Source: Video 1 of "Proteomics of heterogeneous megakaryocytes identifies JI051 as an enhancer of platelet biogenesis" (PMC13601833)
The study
The authors work with imMKCL, an immortalized megakaryocyte cell line made from human iPSCs. The cells proliferate while doxycycline keeps three transgenes (c-MYC, BMI1, BCL-XL) on; removing it (DOX-OFF) starts a maturation culture of about 6 days, used to make platelet-like particles. The authors compare size-sorted cells by proteomics and test JI051, a small molecule reported to bind prohibitin 2 (PHB2), as a culture additive.

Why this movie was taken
It is the vehicle control (DMSO, no JI051), paired with a second movie of cells given 10 µM JI051. Cells are in static culture in a 24-well plate at 37°C and 5% CO2, imaged in an IncuCyte S3 with a ×20 objective. Single greyscale panel, with no fluorescent marker described. One image per hour; the printed clock runs from 0 h to 72 h, where 0 h is DMSO addition on Day 3 of DOX-OFF. Scale bar 100 µm.

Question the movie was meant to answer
How do the shape and size of these cells behave over time in the vehicle control, as a baseline for comparison with treated cells?

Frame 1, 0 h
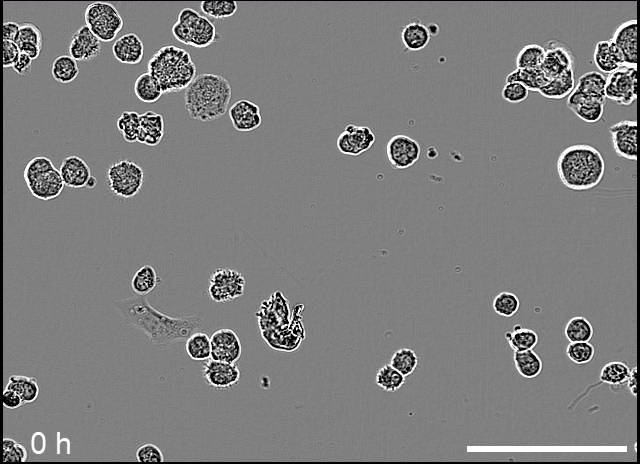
These are megakaryocyte-lineage cells halfway through maturation. Three days without doxycycline should have shut off c-MYC, BMI1 and BCL-XL, removing the drive to proliferate and, with BCL-XL, some protection from apoptosis. In other imMKCL work, days 0-3 are when cells stop dividing, enlarge, become polyploid and add membrane, and days 4-6 are when they extend proplatelets and shed platelet-like particles (PMC12194186). The vehicle control asks how far size and shape progress without JI051, the reported PHB2 ligand, so that any drug effect can be judged against it.

At 0 h the population is already heterogeneous. Most cells are rounded and loosely settled, singly or in small clusters, and range from about 15 to nearly 30 µm across, as expected if they mature out of step; ploidy cannot be read without a DNA label. Many have smooth, refractile edges that suggest an intact membrane, while others carry short spikes or lobed, blebbed surfaces, which could reflect cortical remodelling or early stress. One cell extends a thin process roughly 25 µm long, possibly an early proplatelet, and one lies flat and spread on the plastic. A second, pale and granular cell about 26 µm across has low contrast; it could be thin and flattened or could have a leaky membrane, and a single frame cannot tell. Small particles nearby could be platelet-like fragments or debris.

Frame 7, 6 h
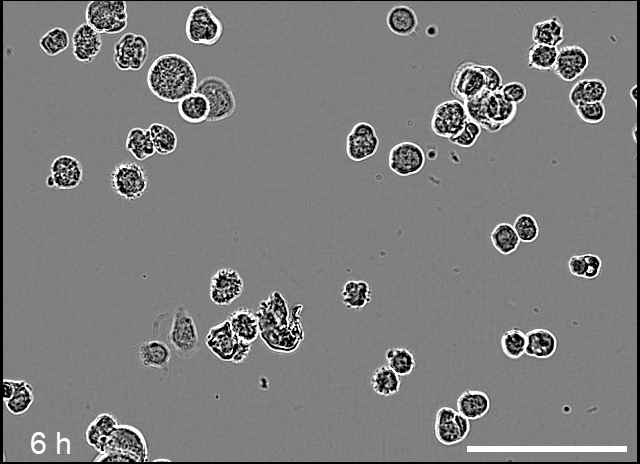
Over these six hours the cells keep remodelling their surfaces, and very large cells are already present. At 3 h a two-lobed giant lies at the lower left beside a small spiny cell; at 4 h it is one round body about 37 µm across. The lobes' combined volume roughly matches the single cell, so this could be a furrow regressing as in endomitosis, although two overlapping cells or a contraction would look similar. A large spiny cell near the pale one becomes smooth and round within about 2-3 h, so at least some spikes are reversible cortical changes, probably actin-driven, rather than a one-way step toward death. Other cells stay spiny, and stress remains possible for them.

The spread cell keeps changing its outline, then pulls in to a compact body by 6 h, consistent with loss of adhesion and cortical contraction; a thin curved strand trails from the small cell beside it.

Fine, smooth strands are also present along the right-hand side. They are at least 65-75 µm long at 1-2 h, shorter where the field edge cuts them at 3 h, and one appears to join a small vacuolated cell at 5 h. They could be early proplatelets, or one detached strand drifting past cells that only touch it. The large ragged body barely changes, as a dead, attached remnant would. No completed division or platelet release can be established.

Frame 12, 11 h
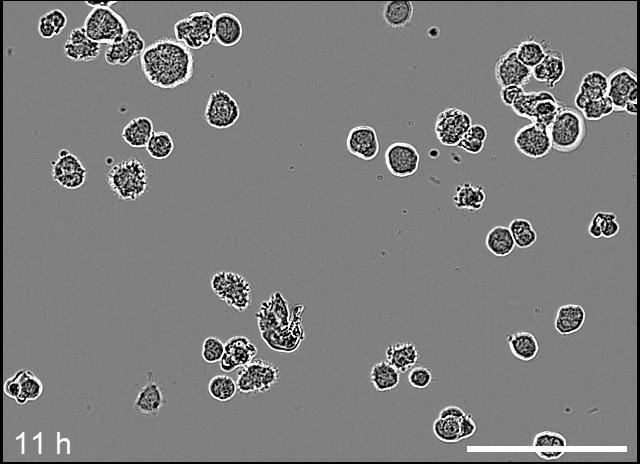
Adhesion and cortical shape keep switching back and forth in these cells, with no clear shift in population size. The spread cell does not stay rounded: it re-flattens, draws out into an irregular tapering shape by 8 h, then by 10 h has probably rounded up against its neighbours. A nearby small cell goes the other way: finely fringed at 7 h and smooth and oval at 8 h, it is angular with thin spikes at 11 h. These look more like brief actin-based attachments to the plastic than proplatelets, which would be longer and beaded.

The pale cell proves to be intact and repeatedly spreading: it has a sharp round edge at 8 h, is flat and low-contrast at 9 h, and is sharp again by 10 h. Near it, the largest cell fully in view, about 30 µm across, is smooth at 10 h but finely spiny at 11 h, another sign that this texture is reversible. Other cells remain spiny or blebbed throughout, so stress or early apoptosis is possible there. Clusters exchange members, suggesting weak cell-cell contact. No division or platelet release is evident.

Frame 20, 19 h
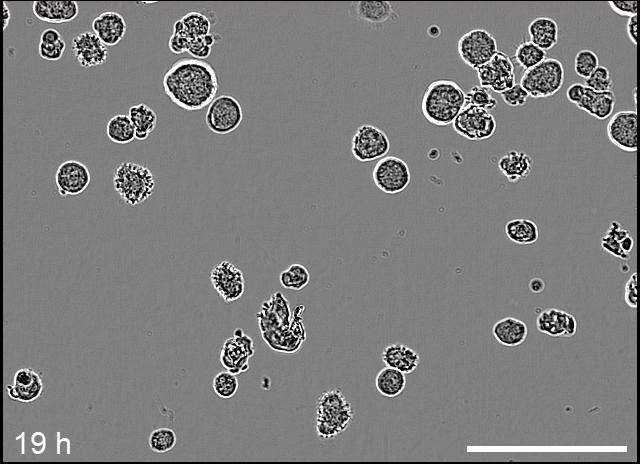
The cells are sorting into two behaviours: some reversibly remodel their cortex, while others stay deformed. The largest cell keeps its spines until about 15 h, then smooths over the next few hours and is round by 19 h. Followed from hour to hour it is also slowly enlarging, to about 33 µm from roughly 28 µm at 4 h, as continued maturation would produce. A neighbour turns flat and low-contrast around 13-14 h, then regains a sharp rounded edge by 19 h, probably by spreading and detaching, although a focus change could contribute. A knobbly cell on the far left also smooths, so blebbing can be reversible too.

In contrast, two small lobed cells at the other side remain knobbly throughout, with one increasingly fragmented by 19 h. Early apoptosis is plausible, perhaps helped by BCL-XL loss, but there is no death marker. Another cell stays spiny for all eight hours; it too is slightly wider than at 0 h, so spines alone do not mark a dying cell.

The small spiky cell rounds up on a thin, kinked thread about 20-25 µm long, more likely a retraction fibre than a proplatelet. No division or platelet release is evident.

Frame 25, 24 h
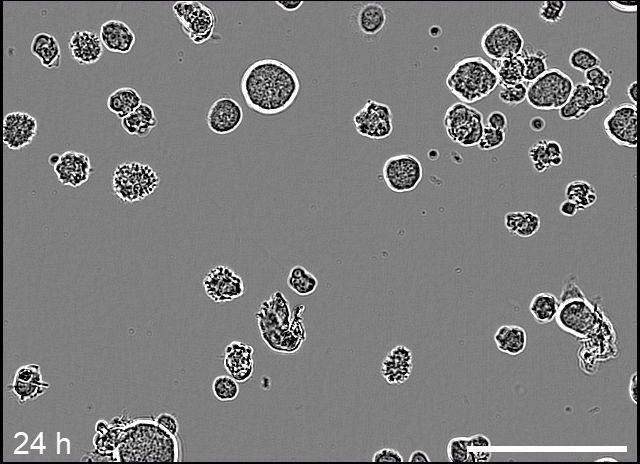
These cells keep diverging in size and surface state, and drift now brings unusually large members into view. A cell about 40 µm across enters from the lower edge at 21 h, already larger than the longest-tracked big cell, which stays smooth and round at roughly 33-36 µm. Such sizes fit endomitotic enlargement; the arrival's own growth was not seen, but the tracked cell has widened by about a fifth since 4 h. Ragged, sheet-like material clings to the arriving giant, and more trails from another cell arriving on the right at 23-24 h. This could be shed membrane, a dead neighbour or disorganised protrusions; neither resembles a beaded proplatelet.

Surface remodelling runs both ways. A smooth cell on the left turns knobbly by 22 h and stays so, while a large cluster cell roughens at 20 h, partly smooths by 22-23 h and roughens again, as fluctuating cortical tension might produce. The fragmented-looking cell persists as a lobed body, so its death remains unproven. The kinked thread still holds the small rounded cell at 20-21 h and is gone by 22 h, when only a small knob remains at the cell's edge, favouring a retraction fibre that was pulled in or broke.

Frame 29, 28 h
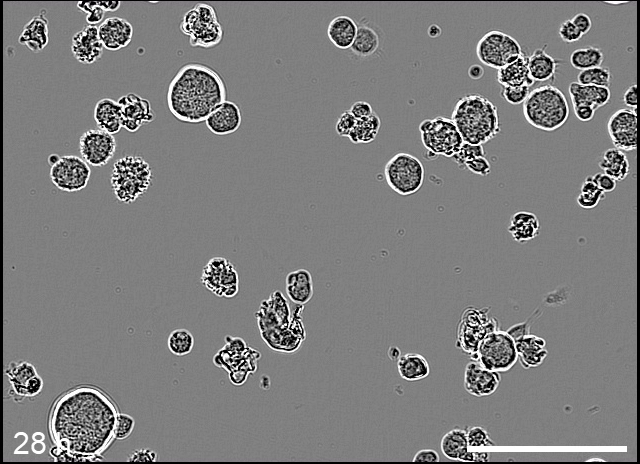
The longest-tracked large cell now shows what looks like failed cytokinesis, the hallmark of endomitosis. Smooth and round at 24-25 h, it is indented into two unequal lobes at 26 h, remains deeply cleft at 27 h, and is one round cell again by 28 h, still about 35 µm across. In megakaryocytes generally, weak RhoA and myosin-II activity lets the furrow regress, leaving one cell with a doubled genome. Without a DNA label, a transient cortical contraction cannot be excluded. There is no net size gain, so any growth would have to follow.

The ragged sheet beside the cell at lower right folds and compacts into a knobbly body, so it was more likely a deforming neighbour than shed membrane. Fine straight threads now run from this group to a faint flat patch, probably an adhesive tail; no beading supports a proplatelet. Several spiny cells smooth out, while one near the ragged remnant becomes strongly lobed.

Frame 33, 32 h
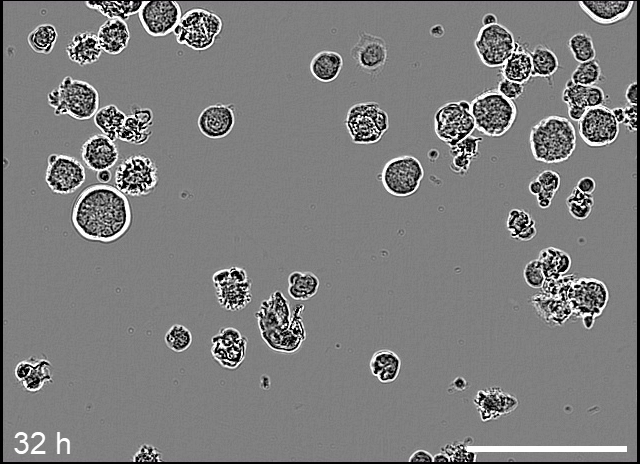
The cells keep remodelling their cortex without measurable growth. The large cell that briefly cleft stays single after separating from its smaller neighbour by 30 h, and is round and about 36 µm across at 32 h. That fits failed cytokinesis but equally a passing contraction. The even larger lower-left cell leaves the field by 29 h, so its loss from view says nothing about shrinkage.

Blebbing reverses in several cells: a three-lobed body near the centre becomes one rounder cell from 29 h, probably as its protrusions retract, and a strongly lobed cell near the ragged remnant also rounds up. The small oval cell above that remnant instead becomes multilobed by 32 h; blebbing or attempted division could explain it, but no daughters separate. Small knobbly cells on the right stay deformed, so stress or apoptosis remains possible there.

The lower-right group loses its threads by 30 h and drifts away, supporting adhesive tails rather than proplatelets. No platelet release is evident.

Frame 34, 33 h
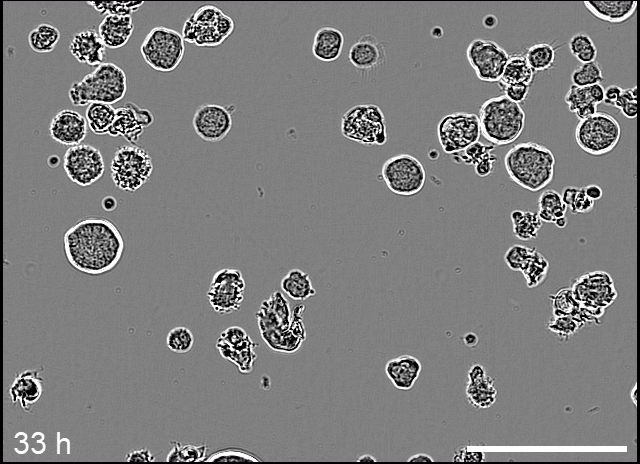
These cells keep adjusting their cortex and attachments without measurable growth. The longest-tracked large cell comes free of its neighbours but remains a single body about 36 µm across, with no renewed cleft. A smooth, round cell of roughly 28 µm in the right-hand group becomes angular within the hour, and another nearby loses its circular outline, probably through uneven cortical tension or brief adhesion.

The small cell above the ragged remnant loses most of its lobes and stays single, favouring blebbing over the attempted division considered earlier. The flat cell near the top draws in its thin skirt, leaving fine radial threads that look like retraction fibres.

Two dark spheres, about 7-8 µm wide and previously touching larger cells, now lie free. They could be shed blebs, apoptotic bodies or small cells that merely lost contact; they are larger than typical platelets. Small knobbly cells on the right stay deformed, and no beaded proplatelet is evident.

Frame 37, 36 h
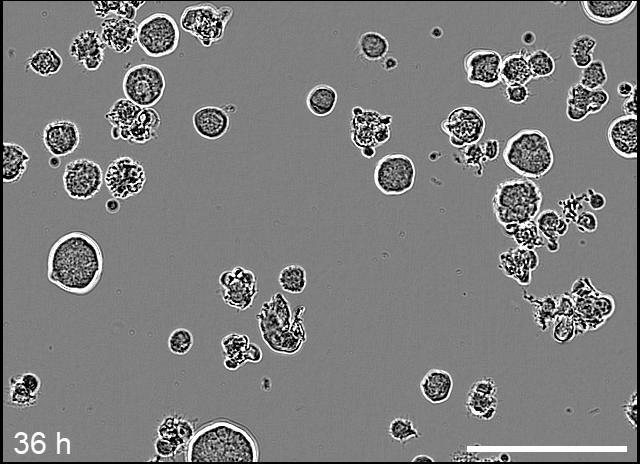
Some of the small, persistently deformed cells now appear to be disintegrating, which strengthens the case for apoptosis. In the right-hand group, one knobbly cell breaks up from 34 h, leaving a spiky remnant and separate round bodies roughly 10 µm wide by 36 h. Caspase-driven fragmentation is plausible, perhaps favoured by lost BCL-XL, but secondary necrosis or separation of small neighbours would look similar.

Larger cells keep their volume while their cortex changes. The angular one roughens at 34 h and has a fuzzy rim by 36 h, whereas its large neighbour becomes scalloped at 35 h and smooths an hour later. A tailed cell in the left cluster also rounds up. Cells near the centre and ragged remnant become more blebbed.

The longest-tracked large cell stays uncleft at about 36 µm. A cell about 43 µm across drifts in from below. The lower-right cluster carries a short knobbly process at 36 h, either an abortive proplatelet or a fragmenting protrusion.

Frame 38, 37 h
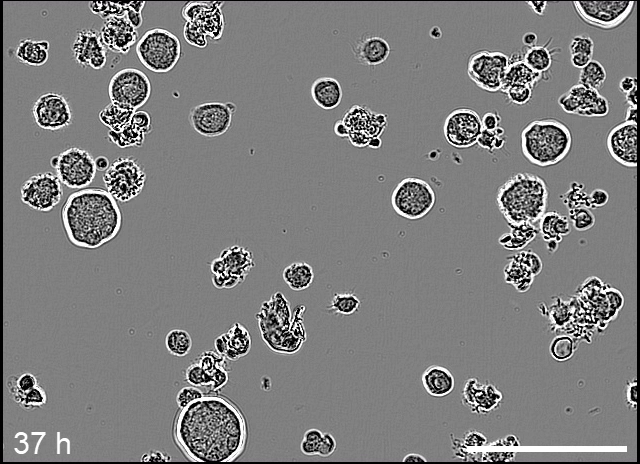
These cells keep changing surface tension and attachment while their volume holds, and one cluster now seems to contain a failing cell. In the lower-right cluster, a pale sphere with a thin rim, about 14 µm wide, bulges out where a darker oval body lay at 36 h. That fits a swollen bleb or a cell losing its membrane barrier, as in secondary necrosis. The cluster's knobbly process has given way to short, irregular projections, so a proplatelet is now less likely. The nearby remnant stays fragmented.

Other cells recover: a lobed cell in the right-hand group becomes smooth and round, while its fuzzy neighbour stays finely rough. A cell with fine straight threads in the upper right is probably anchored by filopodia or retraction fibres, and a formerly round cell on the left turns oval and thin-edged, perhaps starting to spread.

The longest-tracked cell remains about 36 µm, becoming slightly angular as it meets rough-surfaced neighbours. The 43 µm cell, now almost wholly in view, is single and round.

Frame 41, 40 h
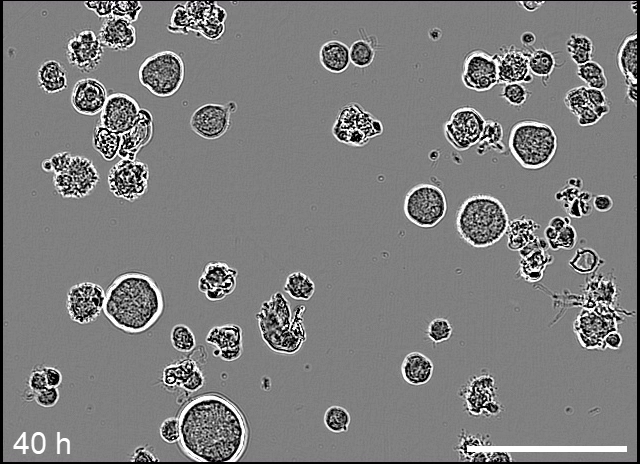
The failing cell in the lower-right cluster now looks like an empty membrane. The pale sphere becomes oval, separates from the cluster by 40 h and ends as an angular, clear-centred outline, favouring membrane failure and collapse over a bleb. The adjoining cells extend thin, branching threads up to about 40 µm long by 40 h. These could be proplatelets, but without clear beads or swollen tips, retraction fibres are at least as likely. Breakup continues in the small right-hand remnant, whose dark pieces and nearby sphere lie apart.

Larger cells keep their size and recover their shape: the fuzzy one becomes scalloped by 39 h, then round with only a fine fringe, at about 32 µm. A left-hand cell smooths at 38 h but roughens again, so recovery need not last. The longest-tracked cell remains single at about 36 µm. The new touching pair near the top formed by two existing cells meeting, not by division.

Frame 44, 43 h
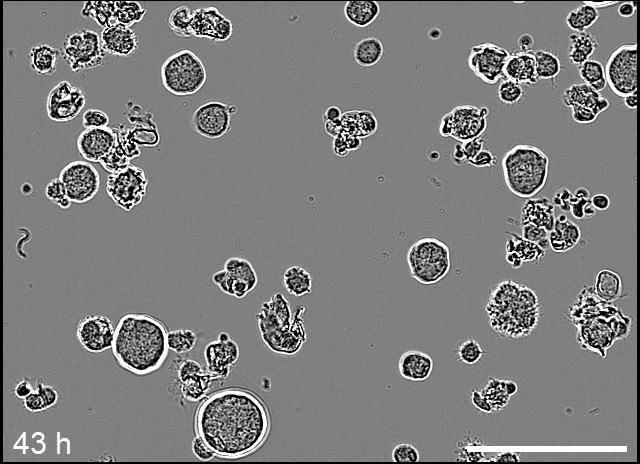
More large cells now go through what looks like failed cytokinesis, one of them into three parts. The fringed cell in the right-hand group, still round at 41 h and about 32 µm across, is cleft into one large and two smaller lobes at 42 h, then is a single, coarsely blebbed body of about 33 µm by 43 h. The lobes' combined volume roughly matches the original cell, arguing against neighbours joining it. Polyploid megakaryocytes are known to form multipolar spindles, whose several furrows regress; without a DNA label, violent cortical contraction remains possible. In the upper-right cluster a second cell splits into two nearly equal lobes at 41 h, is only notched at 42 h and is one scalloped body by 43 h; since its surface is scalloped before and after, contraction is at least as likely there.

The lower-right cluster loses its branching threads by 41 h, favouring retraction fibres over proplatelets. In the left cluster an elongated cell becomes a pale, clear-centred outline, probably another membrane failure, while its blebbed neighbour smooths. The budded cell flattens into a taper and re-rounds. A free curved thread about 18 µm long appears at 43 h; its origin is unknown. The longest-tracked cell stays near 36 µm.

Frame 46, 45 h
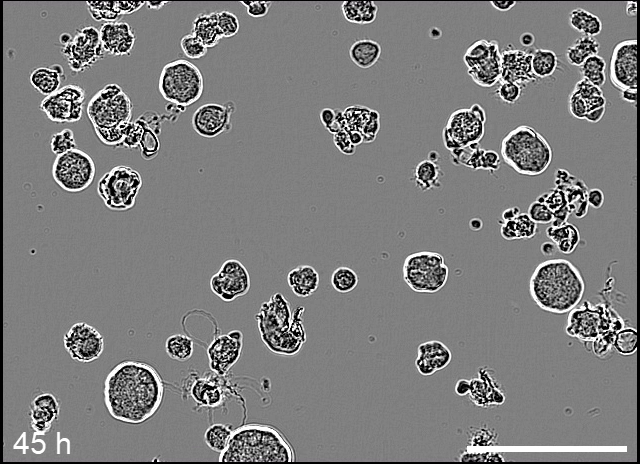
Some of these cells now extend long, flexible processes, making this interval the strongest case so far for proplatelets. The small cells between the two largest cells put out fine curved threads by 44 h, and by 45 h these radiate tens of micrometres. One thread bends into a loop about 20 µm across and a thicker one reaches toward the 43 µm cell. Retraction fibres under tension tend to be straight, so the curves favour microtubule-driven extension, although clear beads and swollen tips are still missing. The lower-right ragged cluster also sends out a wavy thread about 45 µm long at 44 h, which is shorter and knotted an hour later. That could be partial retraction, breakage or debris. No platelet release is established.

The cell that was cleft into three lobes smooths completely by 44 h and stays single at about 33 µm, fitting furrow regression or a passing contraction, with little change in size. Meanwhile, a smaller round cell near the centre becomes lobed, and its larger neighbour is notched by 45 h; that neighbour has been in view since 0 h and is now about a third wider, so steady growth and cortical contraction go together in one cell. The 36 µm cell is unchanged in size.

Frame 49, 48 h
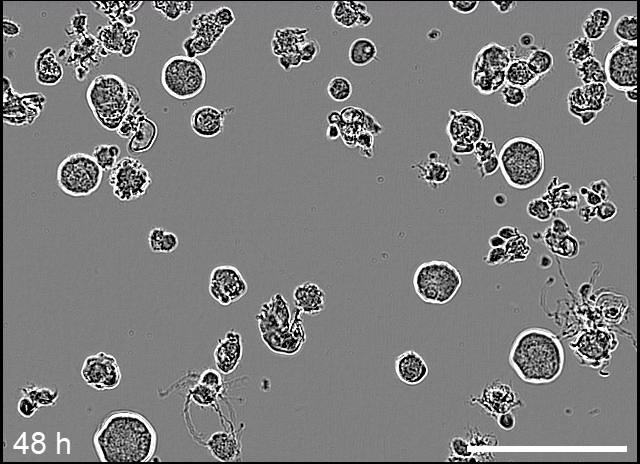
One of these cells now makes processes that look much more like proplatelets. From the lower-right ragged cluster, a thread about 55 µm long extends by 46 h, initially with a sharp bend. At 47 h, a similar-length thread points toward the neighbouring small cells and carries a swelling partway along and a thickened end. By 48 h several wavy, branching threads radiate from the cluster, one with a knob at its tip. Microtubule sliding into membrane-rich extensions would produce these shapes, although trapped particles or a dying cell's protrusions remain possible. The earlier preference for retraction fibres in this cluster now looks weaker.

In the lower-left group, threads also persist, curling and then linking two small cells by 48 h. No fragment is clearly released.

The visible giant cells stay round at about 33 and 36-38 µm without producing threads, so size alone does not predict extension here. The notched cell and its lobed neighbour round up again, whereas small knobbly cells on the right remain lobed and separate into smaller groups.

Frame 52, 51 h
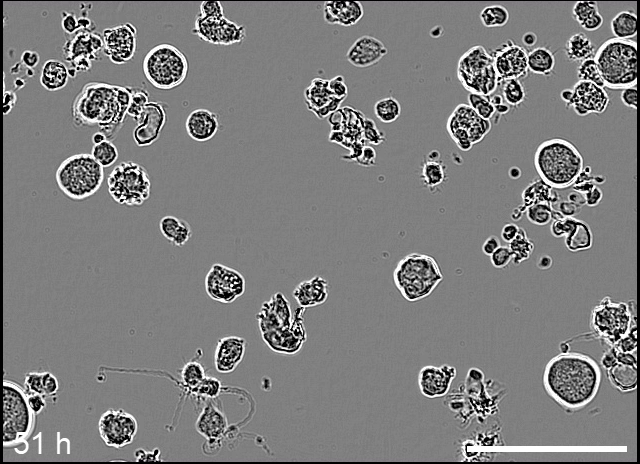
The proplatelet interpretation gains its best support here, because small cells in the lower-left group now carry separate, knob-ended processes. Their looping threads open out after 49 h, and by 51 h one extends about 55 µm outward with a swollen or coiled tip. Another has a terminal knob, and a third, from the lower cell, looks beaded. In megakaryocytes generally, dynein-driven microtubule sliding elongates such shafts and microtubule coils form the tips. The lower-right cluster also shows knob-tipped threads, but it drifts out of view, so its shorter processes need not mean retraction.

At the left edge, a ragged cell stretches to about 50 µm at 49 h, then gives way to scattered bodies roughly 4-10 µm wide by 51 h. Platelet-like release or apoptotic breakup could explain this.

A small right-hand cell swells into a clear, thin-walled sac, suggesting membrane failure. One large cell turns angular and pointed without a visible process, while the largest stay round, so thread formation still does not track size.

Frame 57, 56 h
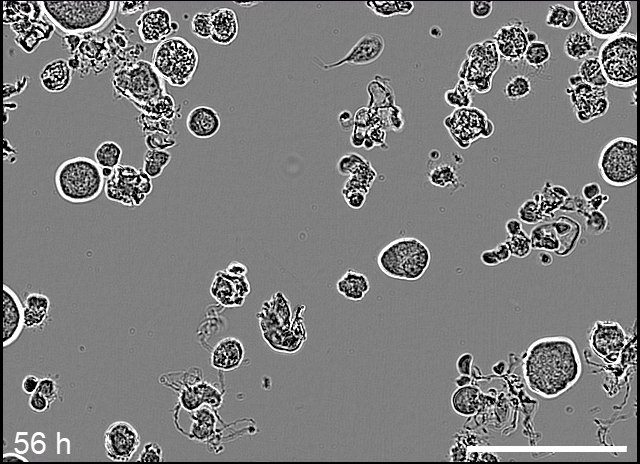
Process formation now spreads to more of the small cells, but the processes are short-lived. In the lower-left group, the 55 µm knob-ended thread is gone by 52 h. Others bend, regroup and curl into loops by 56 h, and the neighbouring oval cell gains a wavy thread. Proplatelets are known to bend and retract as well as elongate, so this fits, although breakage is possible. A separate small cell near the lower edge, ragged and spiky for many hours, spreads into ribbons at 53 h, carries a body about 10 µm wide on curved threads at 54 h and forms a branched tangle by 56 h. The ragged cluster that made long threads earlier, now at the right edge, extends a knob-tipped thread at 53 h. Release remains unproven.

A flat cell near the top grows a tail, perhaps adhesive or an early process; a lobed cell near the ragged remnant extends thick arms at 55 h and is compact again within an hour.

Large cells still deform without threads. The central one scallops and recovers, while one in the left cluster is cleft into two lobes at 54 h, notched at 55 h and single by 56-57 h, again like a regressing furrow or a contraction. A ragged cluster near the top opens into clear sacs, suggesting membrane failure.

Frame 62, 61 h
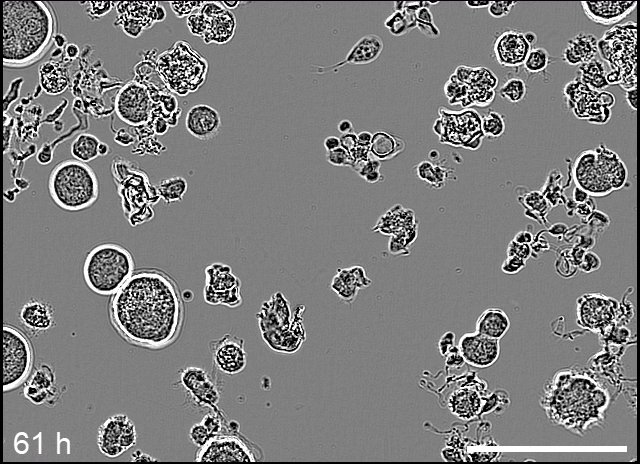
Process formation now extends to possible breakup of proplatelets. Along the left edge, scattered spindle- and dumbbell-shaped bodies, some joined by threads, become prominent by 59-60 h; by 61 h longer ribbons with swollen ends lie among them, one about 45 µm long. Those shapes favour proplatelet fragments over rounded apoptotic bodies, although drift hides the parent cell and platelet function is untested. The right-edge cluster sends out a knob-tipped thread at 58 h and a curled one at 60 h, while the lower-left group's loops have given way to short cords by 61 h.

The central cell, in view since 0 h, has widened by about a third, more than doubling its volume, and now constricts twice. It is notched at 59 h, round at 60 h, then split at 61 h into lobes of about 20 and 25 µm with roughly conserved volume. Cytokinesis or a furrow that will regress is possible, but two constrictions within about two hours are too close for two cell cycles and make contraction more likely. The lower-right giant, the cell that was three-lobed at 42 h, scallops from 58 h and is coarsely fringed by 61 h, so giants are not cortically inert; it is also a little wider than before, at about 38 µm, but has no long process. The largest cell yet, about 45 µm, drifts in at the left. The tailed cell near the top barely changes, favouring adhesion.

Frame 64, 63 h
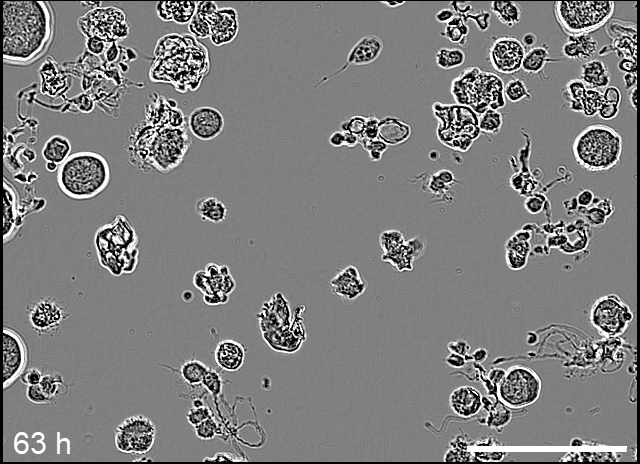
Proplatelet-like extension intensifies in the small cells, while another constriction reverses. The two lobes that formed near the lower right at 61 h become one notched oval by 62 h and a smooth, round cell of about 26-28 µm by 63 h. True division is therefore unlikely; failed cytokinesis as in endomitosis would fit, but its earlier notch makes repeated contraction at least as likely without a DNA label.

The ragged cluster at the right edge fans out long threads at 62 h, which form a curved sheaf reaching about 70 µm by 63 h, with a rounded body among them. The lower-left group again extends looping threads, supporting repeated elongation and retraction. Along the left edge, ribbons rearrange and some fragments remain linked, so complete release is still unproven.

A left-hand cell that had been spiny since 0 h has elongated and folded, and detaches as a compact crumpled body by 63 h. Having held together and widened for more than two days, it was probably alive while spiny. The scalloped giant in the upper right smooths by 62 h, and the coarsely fringed lower-right one drifts out still scalloped. A smooth cell near the left-hand fragments is covered by ragged material at 63 h, so its own surface cannot be judged. The largest smooth cell leaves by drift, not lysis.

